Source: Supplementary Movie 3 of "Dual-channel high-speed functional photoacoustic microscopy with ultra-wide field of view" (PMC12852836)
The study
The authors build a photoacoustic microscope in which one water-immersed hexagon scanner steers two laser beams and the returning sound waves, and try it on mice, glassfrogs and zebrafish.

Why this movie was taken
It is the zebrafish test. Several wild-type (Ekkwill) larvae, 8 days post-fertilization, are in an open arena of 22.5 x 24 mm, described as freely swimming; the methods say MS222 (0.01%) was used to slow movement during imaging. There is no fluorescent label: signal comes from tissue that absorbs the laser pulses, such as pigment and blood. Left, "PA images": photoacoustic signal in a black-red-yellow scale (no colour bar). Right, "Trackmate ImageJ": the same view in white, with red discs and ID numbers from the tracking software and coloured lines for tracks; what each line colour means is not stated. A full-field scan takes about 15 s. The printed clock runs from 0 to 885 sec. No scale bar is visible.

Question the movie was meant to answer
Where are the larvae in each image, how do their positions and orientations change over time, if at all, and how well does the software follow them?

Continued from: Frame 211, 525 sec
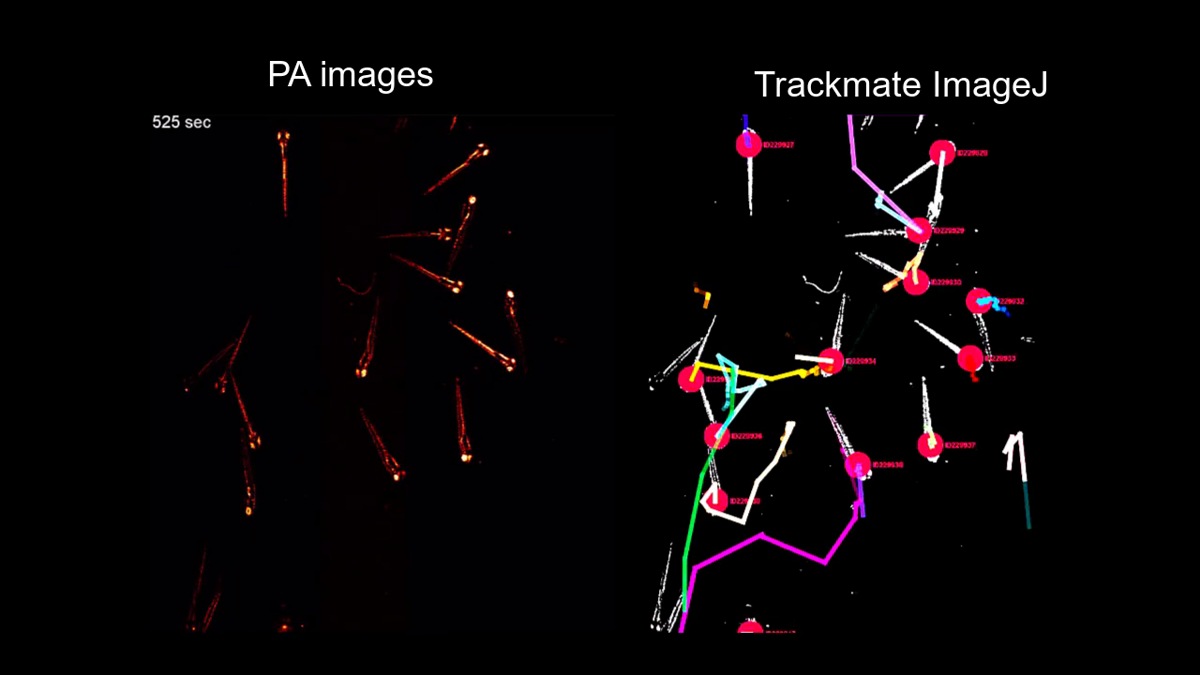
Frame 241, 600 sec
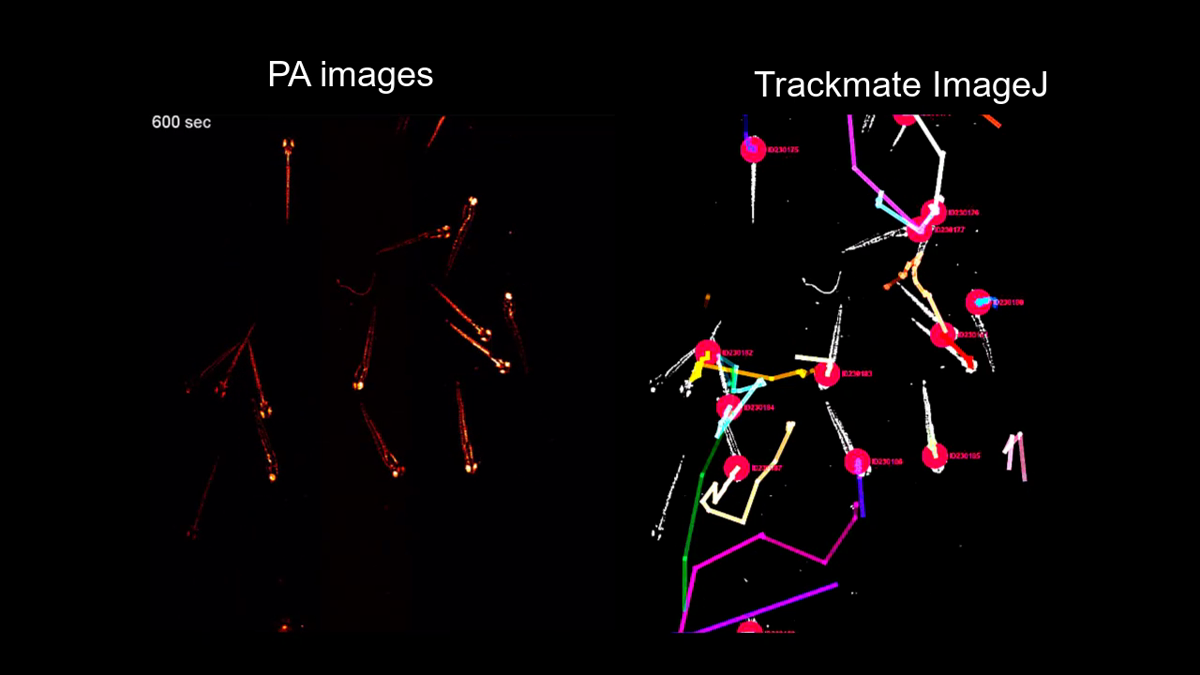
The larvae combine brief excursions with slow, uneven drift. The upper larva that turned right steepens its heading at 540 sec, reaches the top edge by 555 sec and is gone by 585 sec, probably swimming out. At the bottom, an oblique body and a second streak appear only at 570 sec. By 585 sec a long curved outline lies at lower left, either a bend or motion during the scan, and by 600 sec one faint head-down larva remains there. This probably reflects bouts shorter than the sampling interval, so identities are lost.

A right-central larva creeps, then steps headward beside its neighbour at 600 sec. The lower-left pair slides tail-first while the resting upper-left larva slides the other way, also tail-first. Drift is therefore not one uniform current; local eddies are plausible.

TrackMate follows the right-central step, but the neighbour, still in place, loses its own disc and both lines meet at the newcomer. At 600 sec a long line also runs from the 585 sec edge signal into empty water, where there is neither larva nor disc. It does not meet the oblique body's disc of 570 sec, so it records no displacement seen here.

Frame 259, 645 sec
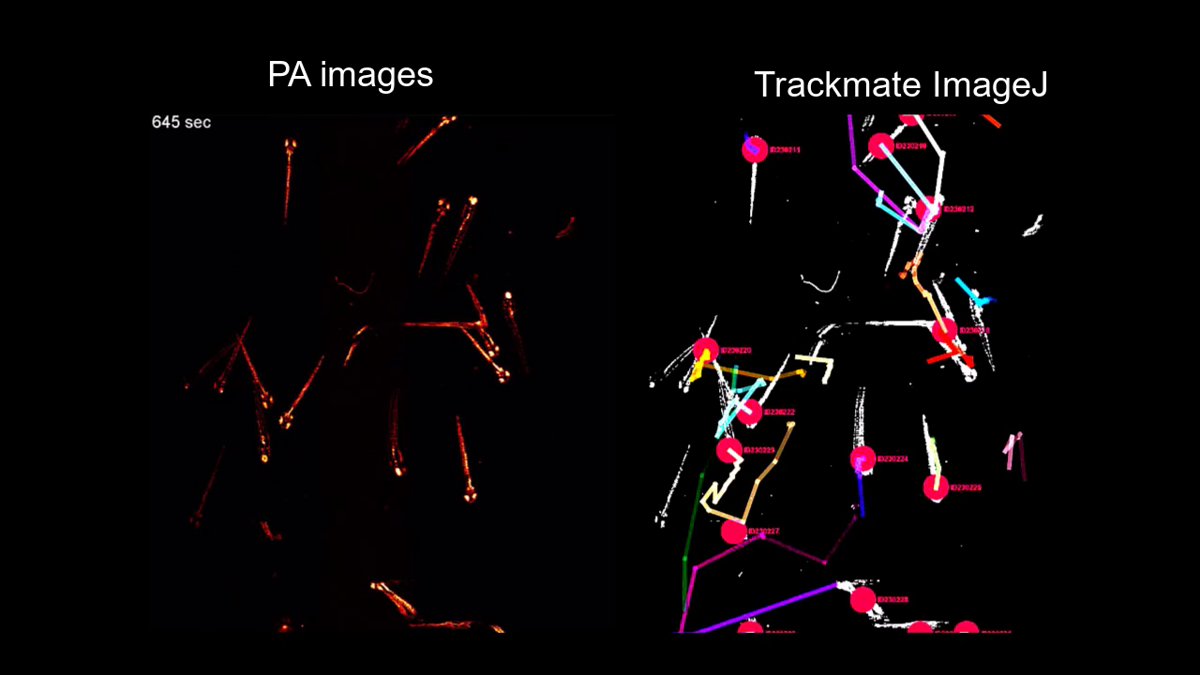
The larvae rest through most of this interval, then several move within the scan ending at 645 sec, another clustered burst through partial sedation. Earlier, by 615 sec, the right-facing upper larva has turned head-up beside its neighbour, where it stays, fitting one brief bout. By 645 sec the central head-down larva has left its place, and a larva facing down-left has appeared near the lower-left pair, probably the same animal. A bent outline now reaches the right-central pair; it is longer than one larva, so it may be two bodies or one moving during the scan.

The head-down larva below swings its tail upright around a nearly fixed head, probably pushed by the departing larva. Its right-hand neighbour advances headward in two steps. The top-edge larva slides in tail-first, as drift predicts. Broad, partial outlines appear along the bottom at 630 and 645 sec; they could be several larvae or one fast swimmer recorded more than once.

TrackMate follows the two-step advance, but the turned larva's track jumps to the top-edge animal, and a lower-left track jumps to the newcomer although its own larva remains.

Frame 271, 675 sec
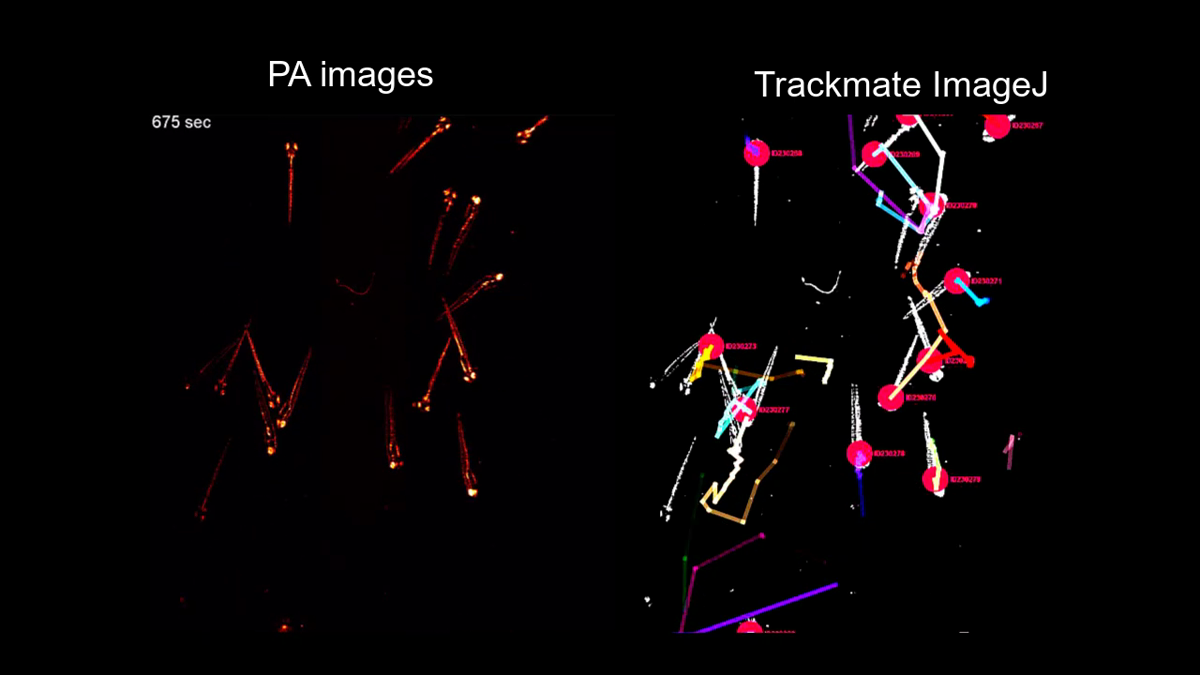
The larvae mostly settle after the burst: the bent outline and the bodies at the bottom are gone by 660 sec. Such fleeting outlines fit one or a few swimmers recorded repeatedly as the scan caught up with them.

In the right-central group, one larva now faces down-left beside its down-right neighbour, probably a pair member that turned. The adjacent head-up larva has turned by about 60 degrees, its tail sweeping across beneath them while its head moves about a quarter of a body length. Passing flow or contact could have pushed it, but with the head displaced too, an active turn is equally possible. All three then nearly hold still through 675 sec, fitting brief activity under partial sedation. At lower left, the newcomer steepens its heading, while the top-edge larva keeps sliding tail-first. Another larva appears head-inward at the upper right edge.

TrackMate marks only one of the down-facing pair at 660 sec, then both, but their links remain uncertain. At lower left, a still-visible larva loses its disc and its line runs onto the newcomer.

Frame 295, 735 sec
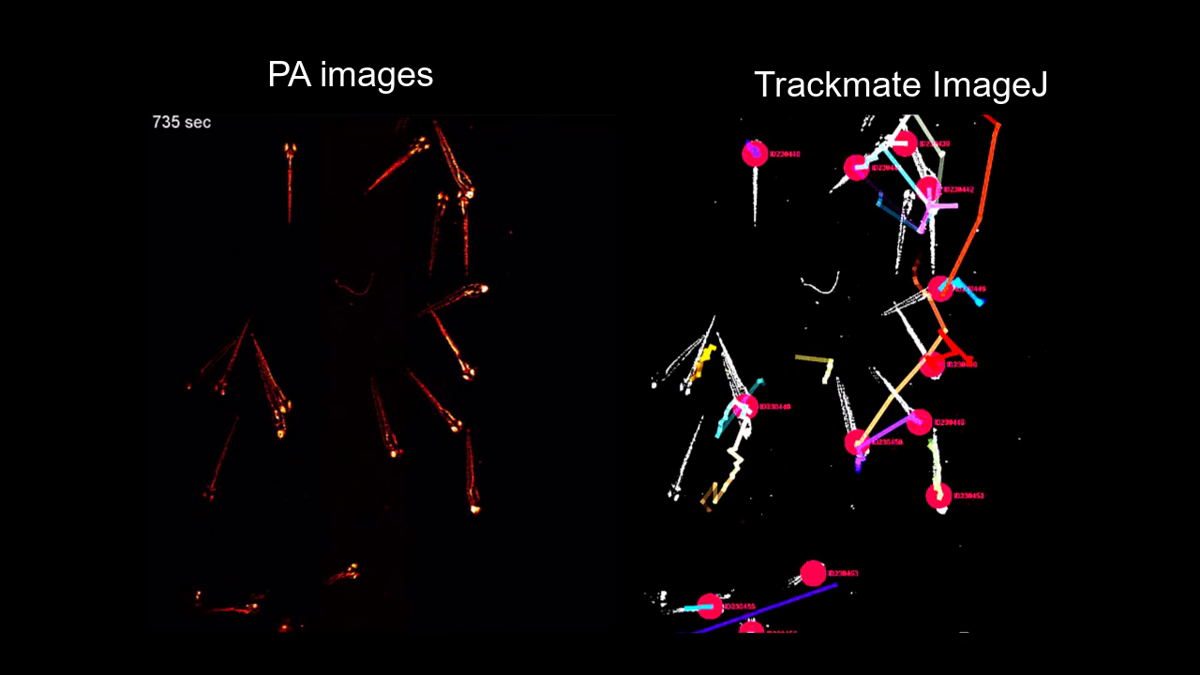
The larvae still rest between short, local bouts, as expected of partial sedation. By 705 sec the upper-right edge larva has vanished and a head-down one appears farther in, probably the same animal. A larva there faces right by 720 sec with its tail at the head of a resting head-up neighbour; by 735 sec one lies back toward the edge facing down-right, its head at that same head. If this is one animal, it bouted repeatedly. The neighbour's tail swings around a nearly fixed head, and by 705 sec it has rolled back to show two eyes and one stripe, probably passively.

Also by 705 sec, the down-left-facing right-central larva is replaced by one facing down-right, probably the same animal after a turn. The adjacent head-down larva's tail swings slightly aside, and the lowest right-hand larva steps headward; all then nearly hold still. Two upper larvae slide tail-first, which supports drift. At lower left, the cluster falls from three heads to two between 720 and 735 sec; the larva with its tail to the right has gone, with no obvious arrival elsewhere. Bodies appear at the bottom by 720 sec, of uncertain origin.

TrackMate apparently swaps the turning larva's track with its neighbour's, briefly marks crossing tails, and by 735 sec links the newcomer's track to a resting larva.

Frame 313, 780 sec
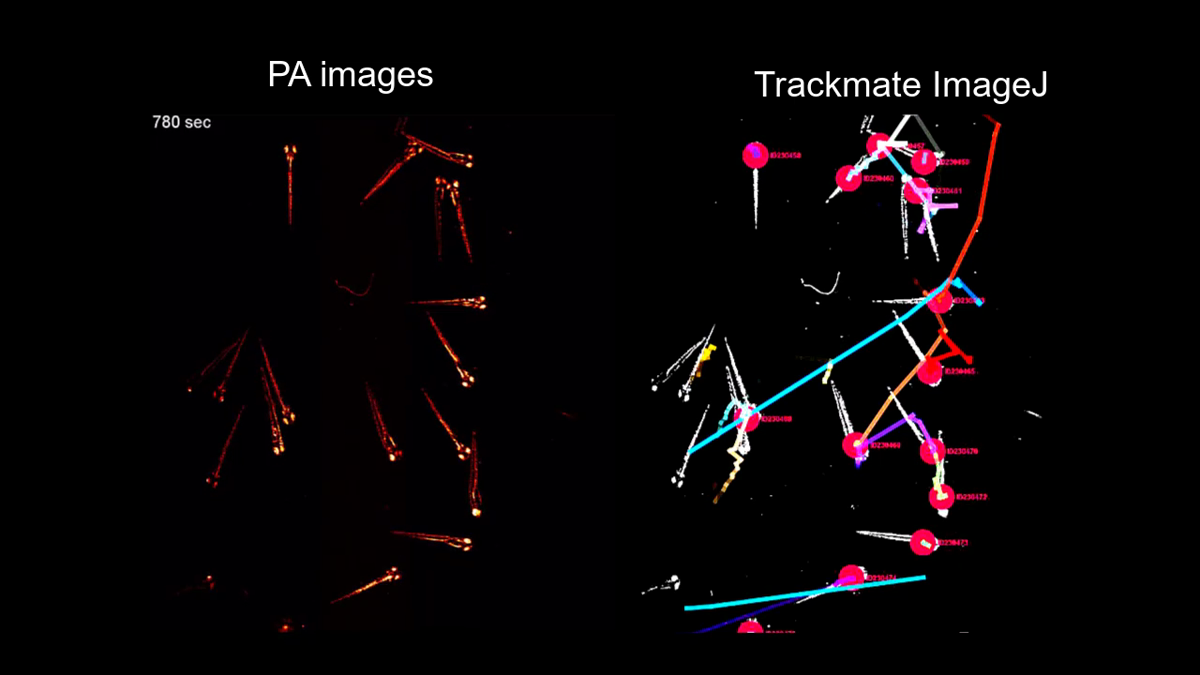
Swimming bouts continue in the bottom group, while passive turning dominates elsewhere, so sedation still leaves some larvae able to propel themselves. By 750 sec the lower-left signals have largely gone and two right-facing larvae occupy the bottom. The simplest reading is that both earlier right-facing animals swam headward, by about one and a half body lengths or more, though their identities are uncertain. The leading one then swings its tail around a nearly fixed head, probably passively, and the other edges forward.

By 765 sec, one larva of the left cluster and one right-central larva step headward, consistent with bouts. In the same scan, the upper-right visitor is more horizontal and clear of the head-up pair, which shifts headward; contact could have stirred them. The right-facing central larva instead levels gradually and rolls until two eyes show, and two larvae slide tail-first, both fitting passive motion.

TrackMate follows the right-central step, but gives the head-up pair one disc. Its arena-crossing line, created after an extra disc near crossing tails, ends on a left larva already there, which carries no disc: a false link. At the bottom, the trailing larva's 750 sec disc completes the line left hanging since 600 sec, joining detections 165 s apart, while a new line from the lower-left runs on to empty water.

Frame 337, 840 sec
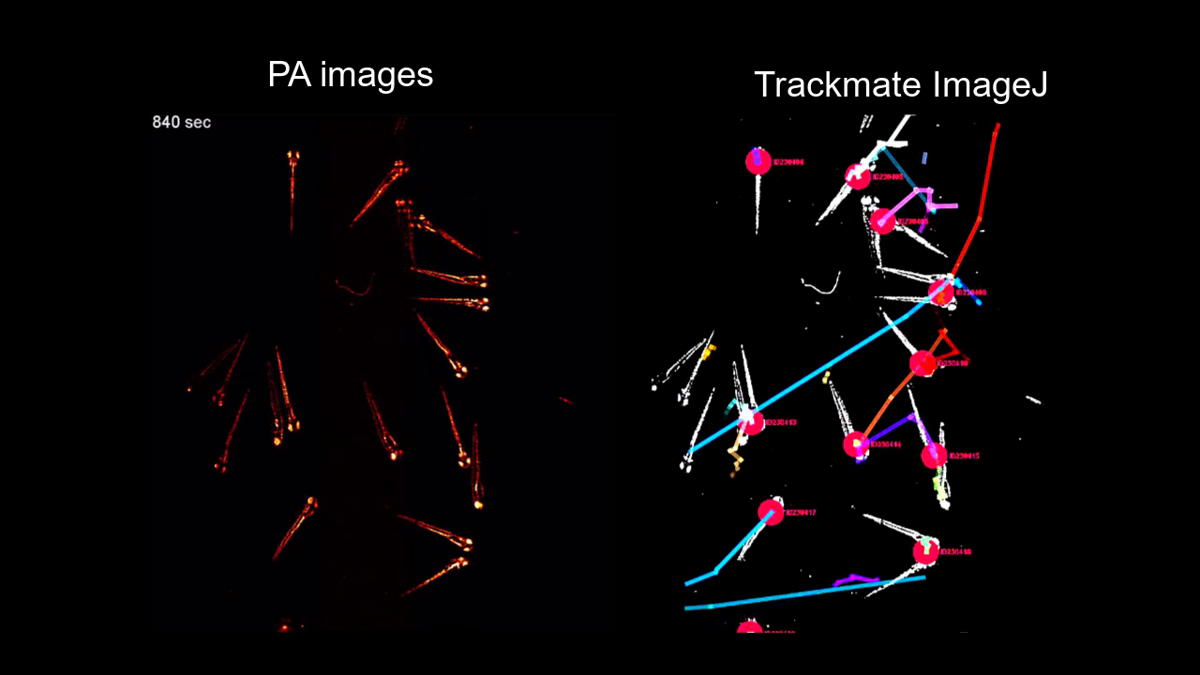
The larvae still alternate short bouts with rest, so partial sedation again leaves swimming circuits excitable. By 795 sec, the upper-right visitor and head-up pair have rearranged: two larvae lie farther left, one facing up-left, and a down-right-facing larva appears beside the central right-facing one. The visitor may have swum there, but identities are uncertain. The resting neighbour barely responds to this arrival, so proximity alone does not reliably trigger swimming.

At the bottom, one larva turns and advances by 810 sec, pauses, then advances again by 840 sec, its head now near another's. In that last scan the lower-left entrant also swims headward and steers upward, with no visible shared trigger. One right-central larva pivots around a nearly fixed head, and others slide slightly tail-first, fitting passive drift.

TrackMate follows the entrant well, but gives adjacent heads one disc in three places; the bottom swimmer's track ends before its last step.

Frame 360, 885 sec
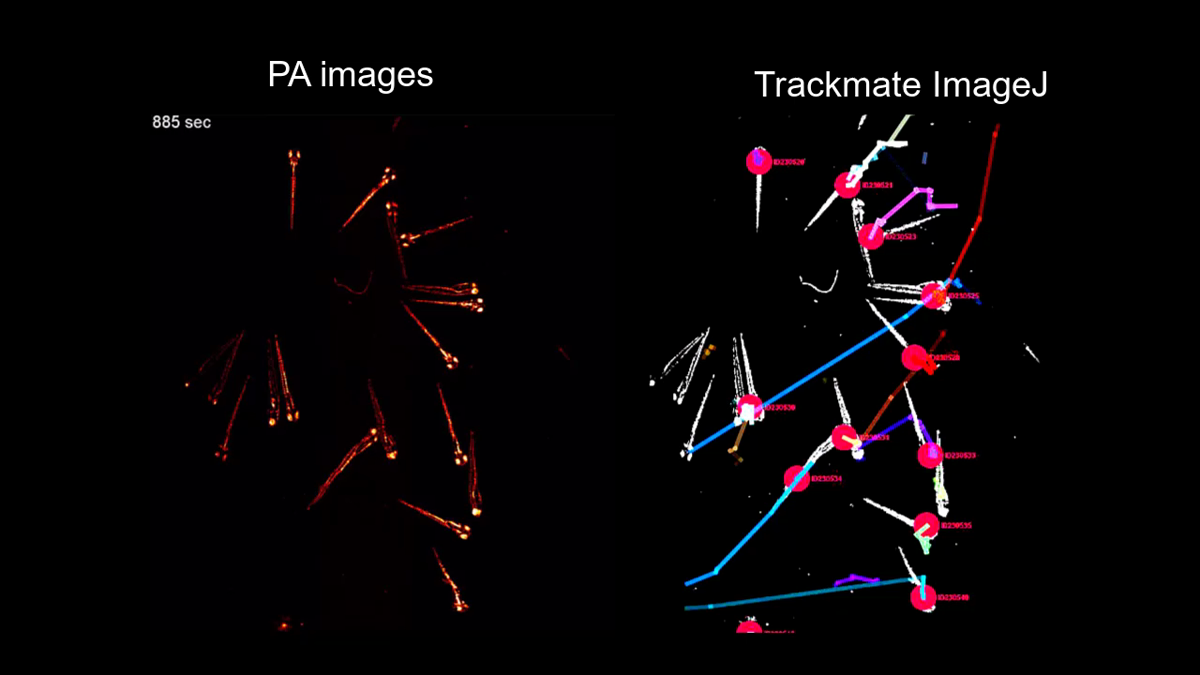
The larvae end the movie as they began, with short bouts punctuating rest and drift, so partial sedation persists. The lower-left entrant veers by 855 sec, steps headward by 870, and by 885 its head reaches the trunk of a resting central larva, which barely responds. Its outline is now about a third longer than before, probably because it advanced during the scan. At the bottom, one of the touching pair turns head-down by 855 sec, advances, then slows; its neighbour slides away sideways, perhaps pushed. Between 870 and 885 sec, the upper larva facing up-left swings to face down-left while its head also shifts, so this may be an active turn, though flow remains possible. The lower-left pair still creeps tail-first, as drift predicts.

At 870 sec the upper arena, including the fixed thread, is blurred, so the extra outline between the right-facing larvae probably comes from movement of the image, not another animal.

TrackMate separates the bottom pair by 855 sec, but the swimmer's own track is not resumed: its disc joins a line from a lower-left detection of 735 sec. One animal's path is therefore split in two, or two animals' paths are joined. By 885 sec the entrant's disc sits on its trunk, while the central larva's track shifts to the entrant's head. The false arena-crossing line persists, so the images record changing poses more reliably than the tracks preserve identity.

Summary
Each larva is a separate animal, visible through its own absorbers: bright head spots, probably melanin-rich eyes, and fainter trunk lines, probably melanophores with some blood. Zebrafish larvae are known to swim in brief bouts of alternating trunk-muscle contraction, and MS222 damps the neural sodium-channel activity behind them (PMC4121177). Here sedation looked partial. Most larvae held their pose for many scans, while a few turned or stepped headward between scans. The initial cluster dispersed by 45 sec. Activity gathered at 210–240 sec, at 375–390 sec, when a new group formed at left and broke up by 450–465 sec, and at 645 sec. Swimmers moved through the lower arena from about 720 to 885 sec. Between bouts, several larvae slid tail-first or pivoted around a nearly fixed head, more like passive drift than swimming, and a few rolled between two-eyed and side-on views. From 270 to 885 sec the upper-left larva slid tail-first by nearly half a body length, while specks at the bottom edge stayed fixed and a fine curved thread moved far less, so image shift does not explain it. Tail beats were not resolved.

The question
The movie answers partly. It clearly shows where most larvae are and which way they point in each scan; 0, 270, 525, 675 and 885 sec show the arrangement changing while some individuals remain recognizable. Faint or overlapping larvae and those at the edges are less certain, and bouts shorter than 15 s leave paths and identities ambiguous. TrackMate follows isolated, slow or modestly stepping larvae reasonably well, as in the lower-left entrant's approach until 870 sec. It fails in crowds: at 0 sec one larva apparently has two discs, and at 885 sec adjacent heads share one, while fixed specks at the bottom edge carry a disc almost throughout. It also bridges long absences. Several straight lines point to places where a disc appears only 105–165 s later, including the false line across the arena, so they are not swum paths. The changing ID numbers seem to label detections, not fish. False links, merged discs and these bridges are why the tracks cannot give reliable individual speeds or distances.

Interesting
First, larvae respond unequally under the same nominal sedation: some step repeatedly while others only drift. In other work, 84 mg/L, slightly below the dose stated here, abolished touch responses and righting within about a minute (PMC8996001), so swimming larvae suggest weaker or uneven exposure. Arousal or health could also differ. I am confident of the difference, not its cause. Fast video of individually housed larvae across MS222 doses, with washout, would test it.

Second, bouts sometimes cluster among neighbours, as at 375–465 sec, yet arrivals at 465–510 and 885 sec leave neighbours almost in place; at 465 sec one rolled without swimming when another's head reached its trunk. Touch or flow may spread activity only when the receiver is excitable. My confidence is low, since coincidence is possible. Controlled touch or water pulses, with and without lateral-line ablation, would help.

Third, tails swing around nearly fixed heads, and larvae slide tail-first in opposite directions. Local eddies, perhaps from scanning or from neighbours, could act on bodies anchored near the head. Larvae are front-heavy and tip nose-down when inactive (PMC13678715), so heads might rest on the bottom, but no depth is shown here. Passive motion is moderately likely; the head contact is a guess. Side-view video, tracer particles and euthanized larvae, with the scanner on and off, would separate these.

